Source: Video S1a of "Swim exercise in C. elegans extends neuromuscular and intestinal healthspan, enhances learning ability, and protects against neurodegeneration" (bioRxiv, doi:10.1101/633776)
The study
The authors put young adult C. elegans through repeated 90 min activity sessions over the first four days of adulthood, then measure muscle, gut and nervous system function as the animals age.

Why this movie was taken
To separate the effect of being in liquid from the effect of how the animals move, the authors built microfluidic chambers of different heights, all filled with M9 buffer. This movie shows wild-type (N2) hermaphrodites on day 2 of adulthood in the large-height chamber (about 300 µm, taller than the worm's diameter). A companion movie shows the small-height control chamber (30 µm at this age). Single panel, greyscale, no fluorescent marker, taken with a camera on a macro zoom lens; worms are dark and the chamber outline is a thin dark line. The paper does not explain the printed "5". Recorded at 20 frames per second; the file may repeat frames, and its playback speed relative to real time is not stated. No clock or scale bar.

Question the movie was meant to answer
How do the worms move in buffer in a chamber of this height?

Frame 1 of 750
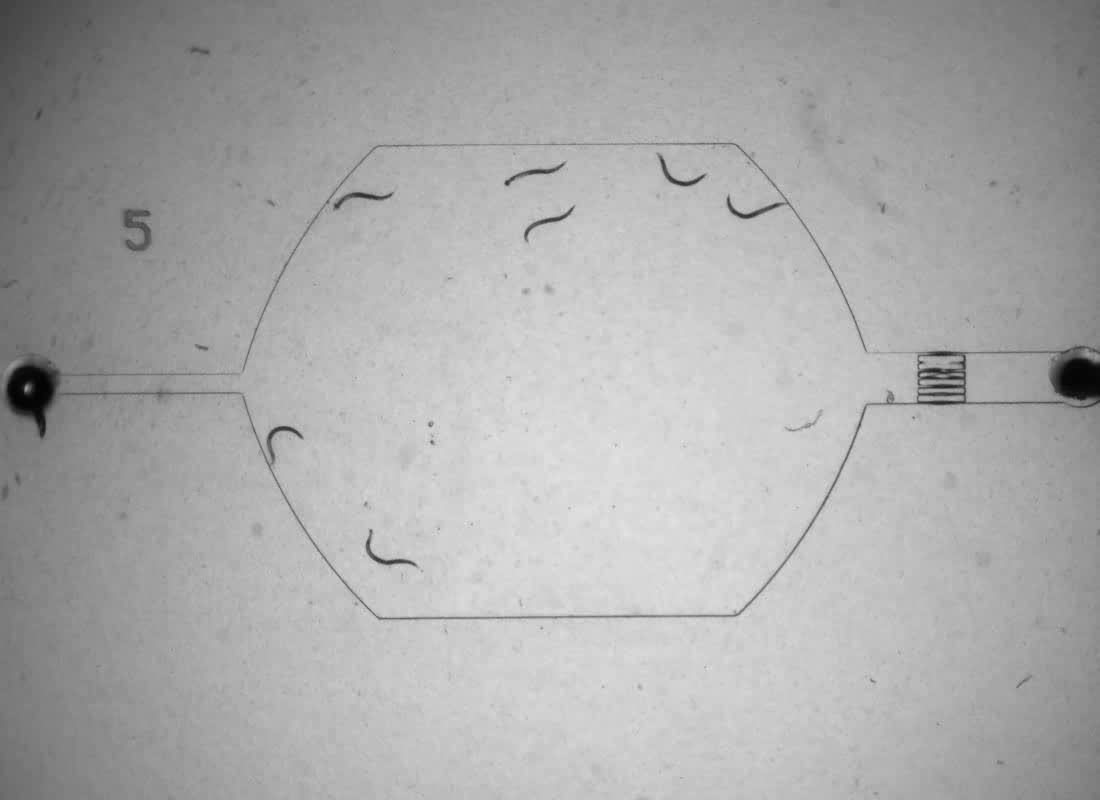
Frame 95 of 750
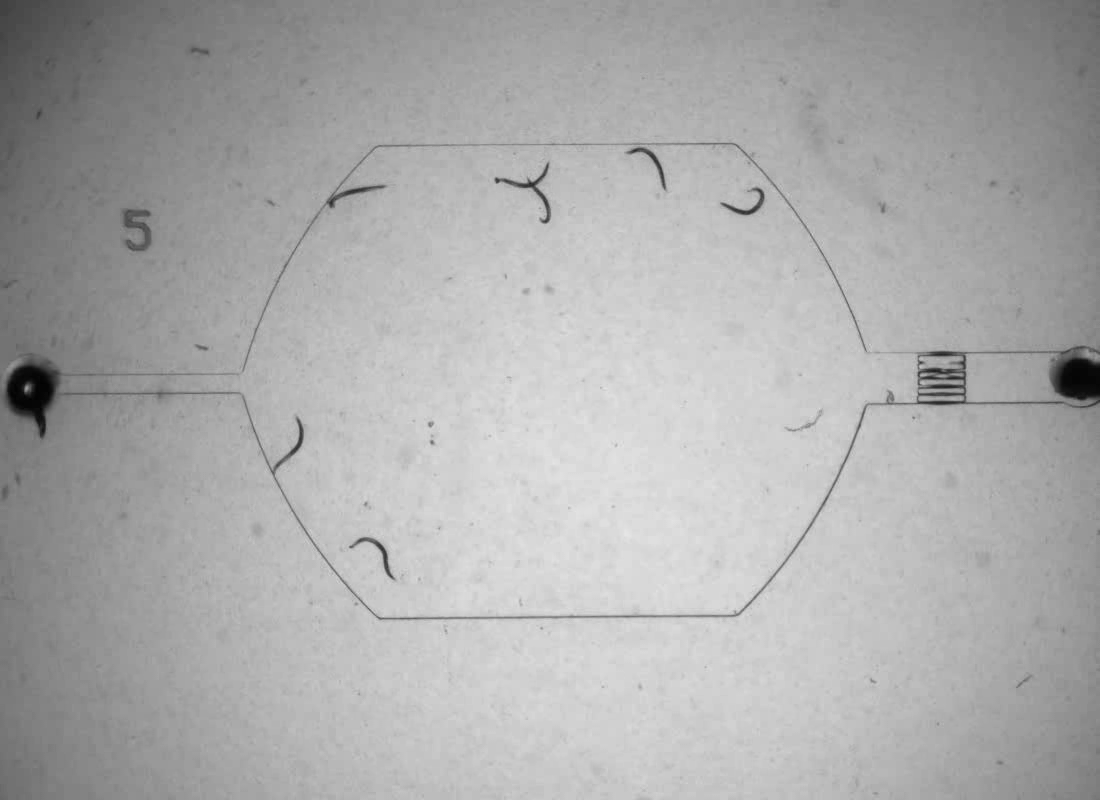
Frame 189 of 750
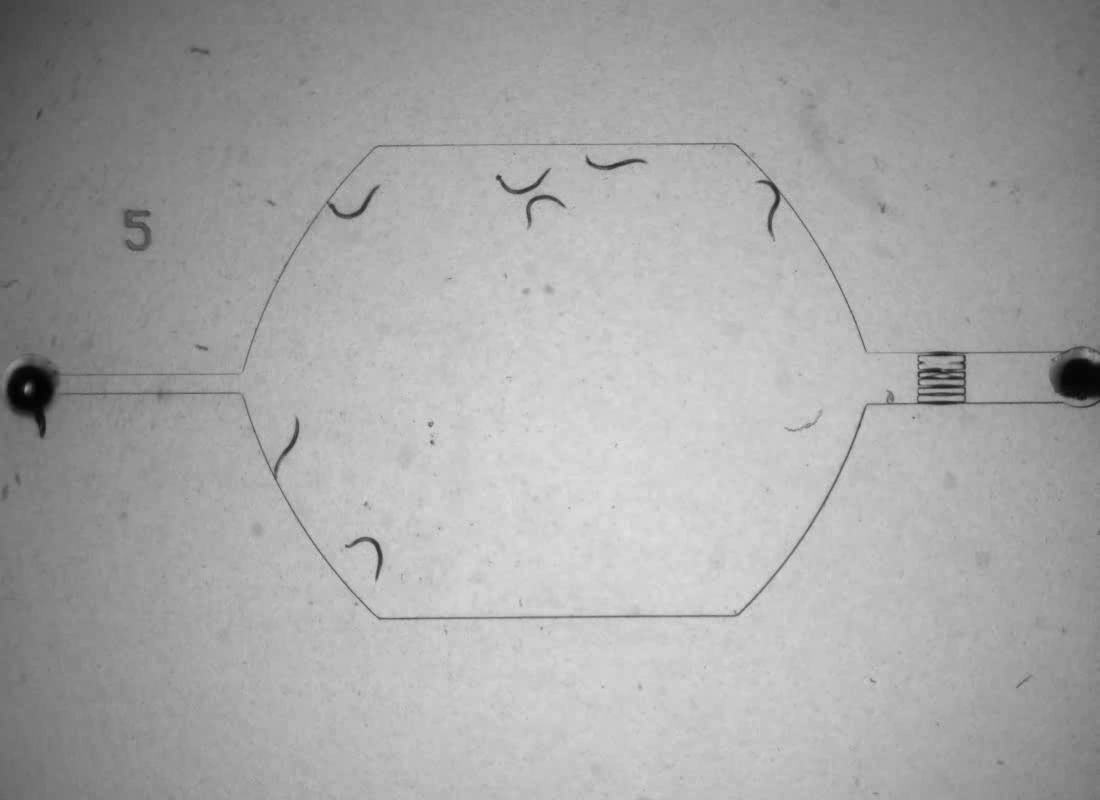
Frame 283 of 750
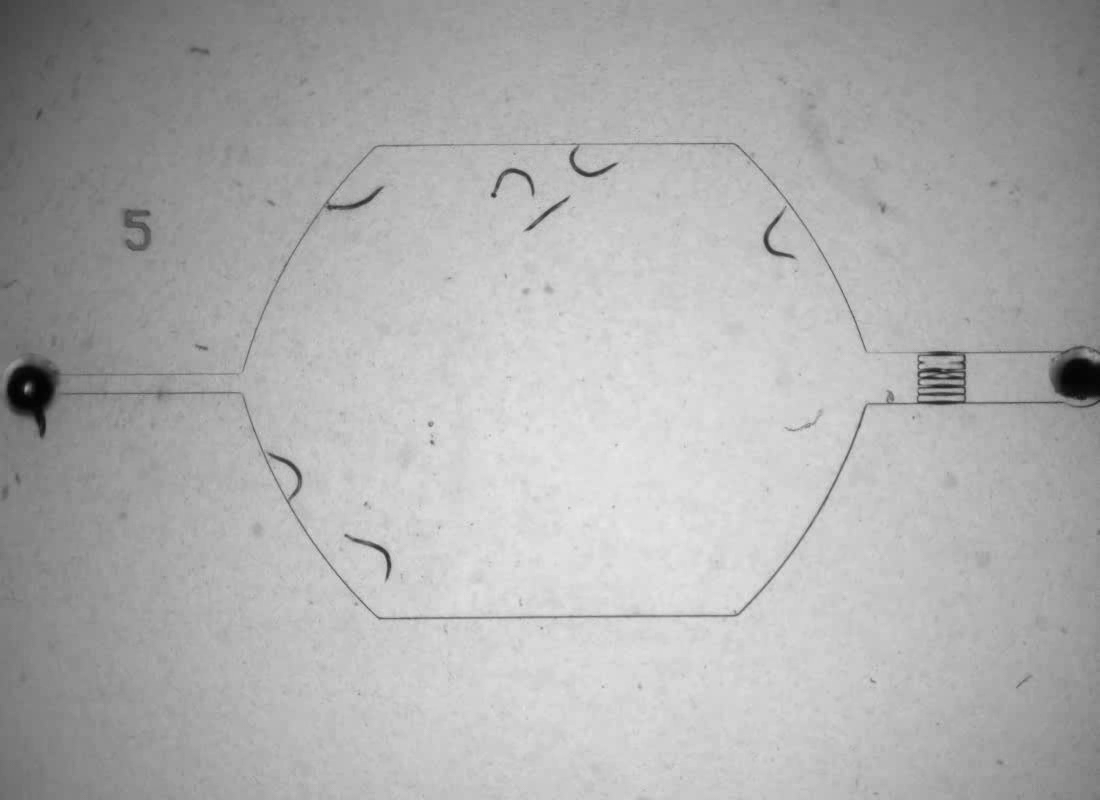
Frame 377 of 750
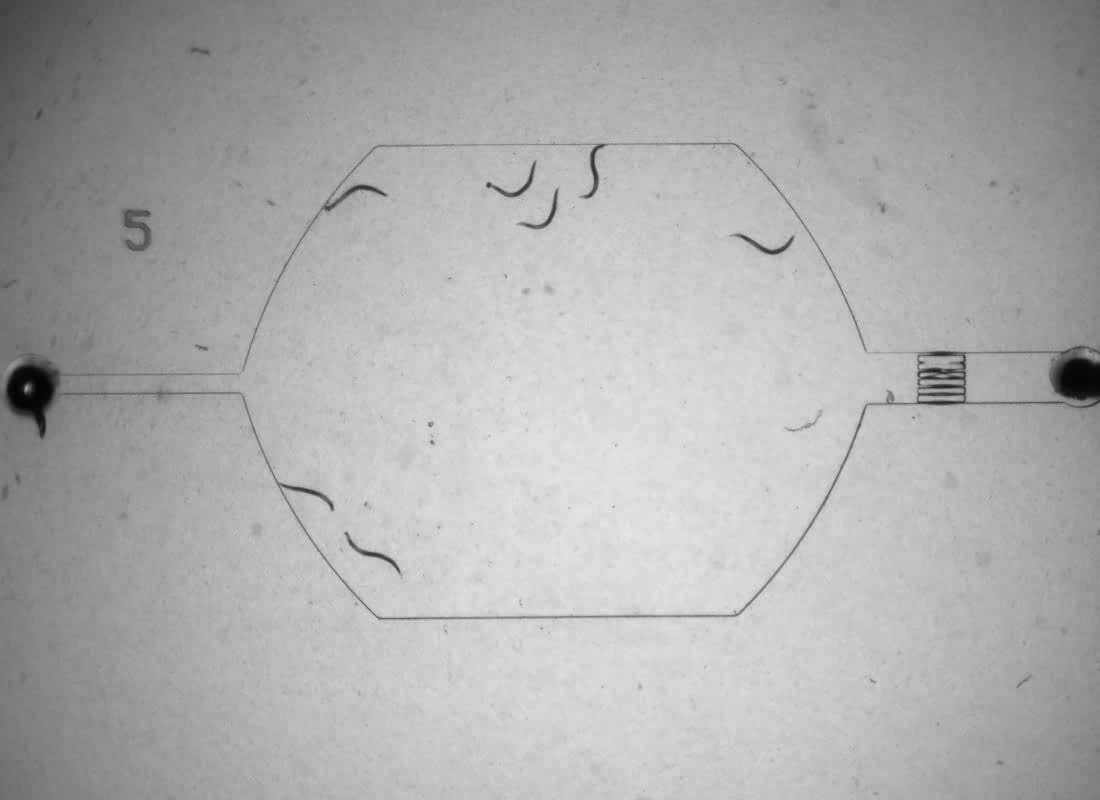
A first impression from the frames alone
Three of seven swimmers pivot about one nearly stationary end, each apparently with a dark knob there. Seen: the lowest worm's thin, knobbed tip stays within roughly a quarter to a third of a body length from frame 1 to 449, before it meets any neighbour, while its body repeatedly reverses curvature. The earlier notes missed this hold. The dark-tipped worm's knob drifts less than half a body length over the movie, and the side-wall worm's end stays at the boundary. Established: a free low-load swimmer normally swings both ends and makes net progress. Inference: material stuck to one end, possibly the tail because it tapers, anchors or drags these animals. If common, this makes part of the swimming exercise tethered bending at a different load, a hidden source of variation between individuals.

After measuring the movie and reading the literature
Stalled swimmers keep their heads, not tails, still
In one chamber of seven swimming worms, two of three reported worms keep one end nearly still while the body beats, but body waves indicate this end is the head rather than the tail, and the dark lump seen on two heads does not predict which worms are held.

What could not be tested comes first: contact with floor or ceiling, the nature of the lump, and the load on the body. The only other movie shows confined worms that cannot swim. Everything here is seven worms in one chamber.

The first reader saw three adults pivot about a nearly still, knobbed end and proposed that material on the tail tethers them.

The stillness is clear in two of the three. The lowest worm's upper-left end stays within 0.26 body lengths of its median position over frames 1-449 and swings 0.42 as much as its other end; the wall worm gives 0.54. The dark-tipped worm is not special: its lumped end swings 0.68-0.79 as much as the other, while an unlumped neighbour is held more closely, 0.46-0.51. The two travelling worms give 0.77 and 0.86, so the measure can find a free end.

The knob is also present in two of three. Head-aligned averages show a lump on the dark-tipped and wall worms; the lowest worm has the least tip ink of all seven. Lump and holding come apart in both directions.

The end is probably the other one. Body waves begin at the still or lumped end in 89 of 90 windows, across all seven worms, and removing near-repeated frames changes nothing. C. elegans normally swims forward with waves running head to tail (established), so the held end is the head (inferred, about 93%). Travel direction agrees in the three worms that move, 15 of 16 windows, but is uninformative for the slow ones: the lowest worm led with that end in 1 of 3 moving windows and the unlumped neighbour in 0 of 1.

The simplest account is a forward-beating worm making no headway. For the wall worm this is nearly visible: its head lies on the boundary and its tail beats in the chamber. For the lowest worm the side wall is 0.45 body lengths away, so contact with floor or ceiling, or weak adhesion, remains inference. From about frame 463 a second worm swims into it and their heads stay within about 20 px to the end, though strict contact is intermittent. One pair cannot separate adhesion from two swimmers pushing together.

Beat rate shows no difference between named and other worms, but seven animals are too few to exclude one. Figure 2, the legend, Table S1 and the passages found do not mention held animals. The nearest paper opened describes tail-to-tail sticking caused by an added bacterium. The finding is mostly ordinary: stalled swimmers, with what looks like debris on two heads.

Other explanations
1. Tail anchored by attached material (first reader): about 5%. Against: wave origin in 89 of 90 windows would require sustained backward swimming by all seven worms; the lowest worm has no lump. For: the lowest worm's few moves do not favour the held end.
2. Debris on the head anchors or drags a worm: about 20% for the wall worm, 15% for the dark-tipped. For: both carry a lump and travel little. Against: the dark-tipped worm drifts lump-first with a ratio of 0.79, similar to one stationary traveller (0.78; the other 1.02); lowest and top2 stay put without a lump.
3. Clear sticky material or weak head adhesion in the lowest worm: about 30%. For: held 0.45 L from the wall, then head-to-head with another worm for about 290 frames. Against: the head wanders up to 0.26 L, strict contact is intermittent, and opposed swimmers can press together.
4. Tracking or repeated-frame artefact: under 3%. The same measure gives large excursions in the travellers; near-repeats are 0-8 samples per worm and dropping them changes nothing.

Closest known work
Nearest opened: PMC3898767 (passages): bacteria make swimming C. elegans stick irreversibly by their tails into worm-stars. Same: swimmers in liquid joined at one end. Differs: tails not heads, a specific bacterium added, dozens of worms. It cites occasional earlier rosettes in other nematodes. What is left as new: one head-to-head pair and still heads in a few worms, cause unknown.
PMC7252395 (opened, passages): OP50 is biofilm-defective; autoaggregation is discussed for clogging of devices. Bears on the lump; no lumps on heads in the passages read.
PMC4277086 and PMC3391229 (listings only): muscle activation in swimming; a model assuming waves start at the head.
From memory only: attraction of swimming nematodes to surfaces (Yuan, Raizen, Bau); not found in searches, so a lead, not a test.

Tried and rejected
Three lumps: rejected, the lowest worm has the least tip ink of seven. Tail identity: rejected by wave origin, 89 of 90 windows. Lump predicts holding: rejected by top2, lowest and the dark-tipped worm. Changed beat rate: not found, weak test. First tracking pass swapped ends after coils in the two travellers; redone with a pale-neck score. A lenient contact threshold gave zero gap before as well as after contact and was discarded. My earlier claim that travel direction supports head identity for the held worms is narrowed: it holds for the three movers only.

